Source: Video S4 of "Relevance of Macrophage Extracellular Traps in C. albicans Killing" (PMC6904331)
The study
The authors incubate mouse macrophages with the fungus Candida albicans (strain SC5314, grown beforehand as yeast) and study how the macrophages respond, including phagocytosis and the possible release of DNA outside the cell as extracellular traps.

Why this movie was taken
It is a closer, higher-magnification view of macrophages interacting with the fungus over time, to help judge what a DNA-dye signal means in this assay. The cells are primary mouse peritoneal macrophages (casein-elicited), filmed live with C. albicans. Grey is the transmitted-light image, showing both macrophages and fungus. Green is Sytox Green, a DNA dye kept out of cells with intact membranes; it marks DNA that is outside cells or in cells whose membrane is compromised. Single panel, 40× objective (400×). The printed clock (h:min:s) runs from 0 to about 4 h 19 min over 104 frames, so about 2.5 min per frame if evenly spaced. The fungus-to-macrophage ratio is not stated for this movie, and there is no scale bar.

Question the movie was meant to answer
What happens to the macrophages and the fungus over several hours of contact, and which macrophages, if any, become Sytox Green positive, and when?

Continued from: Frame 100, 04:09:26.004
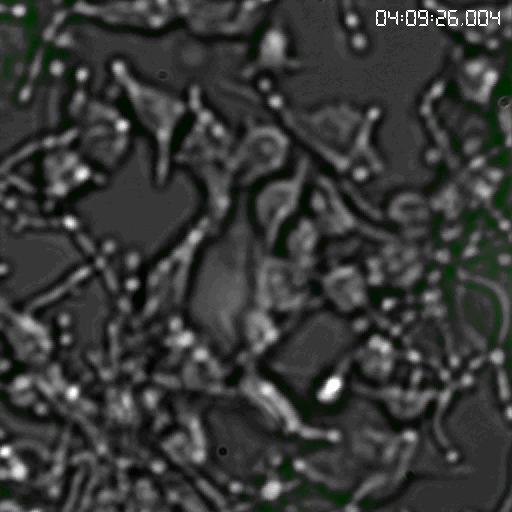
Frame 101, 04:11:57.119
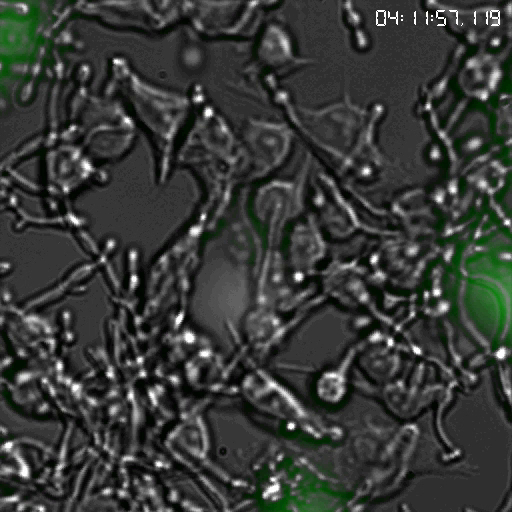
Most macrophages near the lower-right hyphae still hold the fungus behind sealed membranes, and restored focus makes their lack of Sytox informative again. The small macrophage on the short filament is once more a round, granular body on a stalk, so the spreading I read as a cup climbing the wall at 4:06 did not lead to lasting coverage. It probably relaxed or retracted its protrusion while staying attached. It still excludes the dye, which argues against rupture, although earlier, non-permeabilising injury remains possible.

Just above, two hypha-bound macrophages show rounded outlines and internal detail, with rod-like fungal segments across or inside the lower one, and neither is Sytox-positive. The crossed filaments and large loop remain continuous, so contact has not visibly broken the hyphae.

Sytox-positive DNA returns at the upper left, behind the loop and over the granular debris at the bottom, with only a trace at the centre. These are the old sites, so they indicate persistent remains rather than new deaths, and no fibres identify traps.

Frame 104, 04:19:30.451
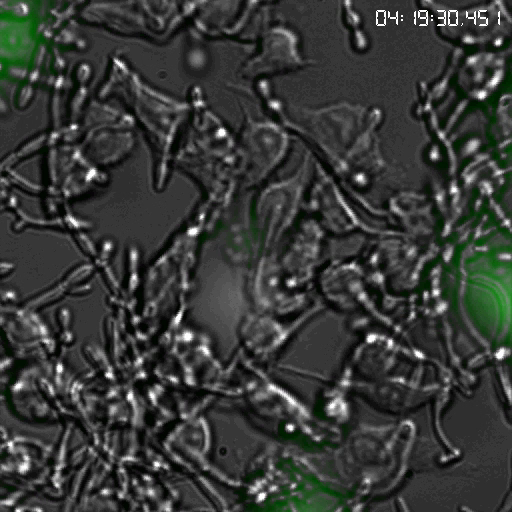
Most macrophages end the movie still moving and gripping hyphae with sealed membranes. The small cell on the short filament turns from a round body into a wedge by 4:14, spreads irregularly at 4:16, then pulls back into a knobbly clump on its stalk by 4:19. This repeat of protrusion and contraction fits active actin ruffling that never anchors well enough to enclose the fungus, and with no clear Sytox gain it weakens the idea of early injury. Blebbing remains possible.

Beside it, a hypha-bound macrophage stretches into a lens along its filament, while one beneath the hyphae in the middle rounds up around its filament. The lower daughter at the top broadens onto a flat base by 4:16, so its long rounding after division was reversible rather than terminal.

At the bottom, the clump left by the macrophage that collapsed from 3:01 breaks into separate granules, as a dead cell's remains would. It overlaps the old Sytox patch, so its own staining cannot be read. Elsewhere, Sytox-positive DNA keeps its old sites without trap-like fibres, and no macrophage that could be followed in focus clearly became positive in over four hours. The hyphae remain visibly unbroken.

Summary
*Candida albicans* escapes containment by switching from yeast to hyphae, which macrophages must enclose with actin-driven membrane or keep holding as they lengthen; hyphae too long to swallow can be held in unsealed, actin-cuffed phagosomes (PMC5897098). Most fungi begin as budding yeasts or short germ tubes. By 0:33 filaments are lengthening and macrophages are crawling onto them; at about 0:50 one draws a sleeve of cytoplasm along a filament, though sealed uptake is not shown. Other macrophages become spindle-shaped between yeast-sized bodies, probably stretched by internal filaments. At 2:13 a macrophage at the top divides; one daughter soon lengthens, while the other stays mostly rounded until it flattens at 4:16. From 3:01 a macrophage at the bottom abruptly collapses, and by 3:19 it is a granular clump, probably dead. Others alternate between protrusion, contraction and re-spreading, and near the lower-right hyphae one cell repeatedly spreads and contracts on a short filament from 3:36 to 4:19 without enclosing it. A captured yeast puts out new growth from 3:36. By the end a dense, visibly unbroken hyphal network surrounds macrophages that mostly exclude Sytox Green, so these cells reshape and persist but do not visibly stop the fungus.

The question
The movie answers this partly. It clearly shows hyphal growth, macrophage attachment and reshaping (0:00, 2:13, 3:44, 4:19). No macrophage followed in focus clearly turns Sytox-positive in over four hours, and no positive site appears beyond the upper-left, central, right-hand and bottom areas already lit at 0:00; these mark DNA or dead cells present from the start. The one probable death, the bottom macrophage from 3:01, happens while focus is lost (2:28 to 3:16), and its clump overlaps the old bottom patch, so its dye entry cannot be timed. After 3:19 the known bottom patch is less than half as bright, so faint positives could be missed; defocus at 3:11 and 4:01 makes negativity uninformative. This field also understates death: in the companion 100× movie, separate Sytox-positive spots rise from about 6 to about 60 in 2 h 20 min. In human macrophages, *Candida* damage builds slowly over the first 10–12 h (PMC6189146). No identifiable trap fibres appear, but this neither excludes traps nor shows what death or NETosis-like release would look like.

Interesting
1. A macrophage completes division at 2:13–2:25 during the challenge, and a cluster cell may divide at about 1:48. I am confident of the first; whether it carried fungus is unknown. In J774.1 macrophages about 36% of divisions fail with live *Candida*, with hyphae spanning both daughters in every failure (PMC3430961), so success here may mean that no hypha crossed the furrow. Test with a chromatin reporter and fluorescent *Candida*, comparing division with and without enclosed hyphae.

2. Spindle-shaped macrophages stretch along filaments without detectable Sytox entry while in focus (2:13, 3:44). Membrane reserves or repair may tolerate hyphal load. I am fairly sure of the stretching, less of its cause. Test with confocal imaging, phagosome-membrane and lysosome markers, and yeast-locked or candidalysin-deficient strains.

3. The central DNA loses most of its brightness between 2:03 and 2:13, as neighbouring macrophages move onto it, while the bottom patch and image sharpness hold steady; it never regains its former level and persists as a faint, granular, roughly nucleus-sized disc. Neighbours may have flattened or partly digested a dead cell, or it may have tipped out of plane. I am confident of the local loss but not of its cause. Test with z-stacks and labelled dead cells, with and without *Candida*, adding a lysosome marker and DNase inhibition.

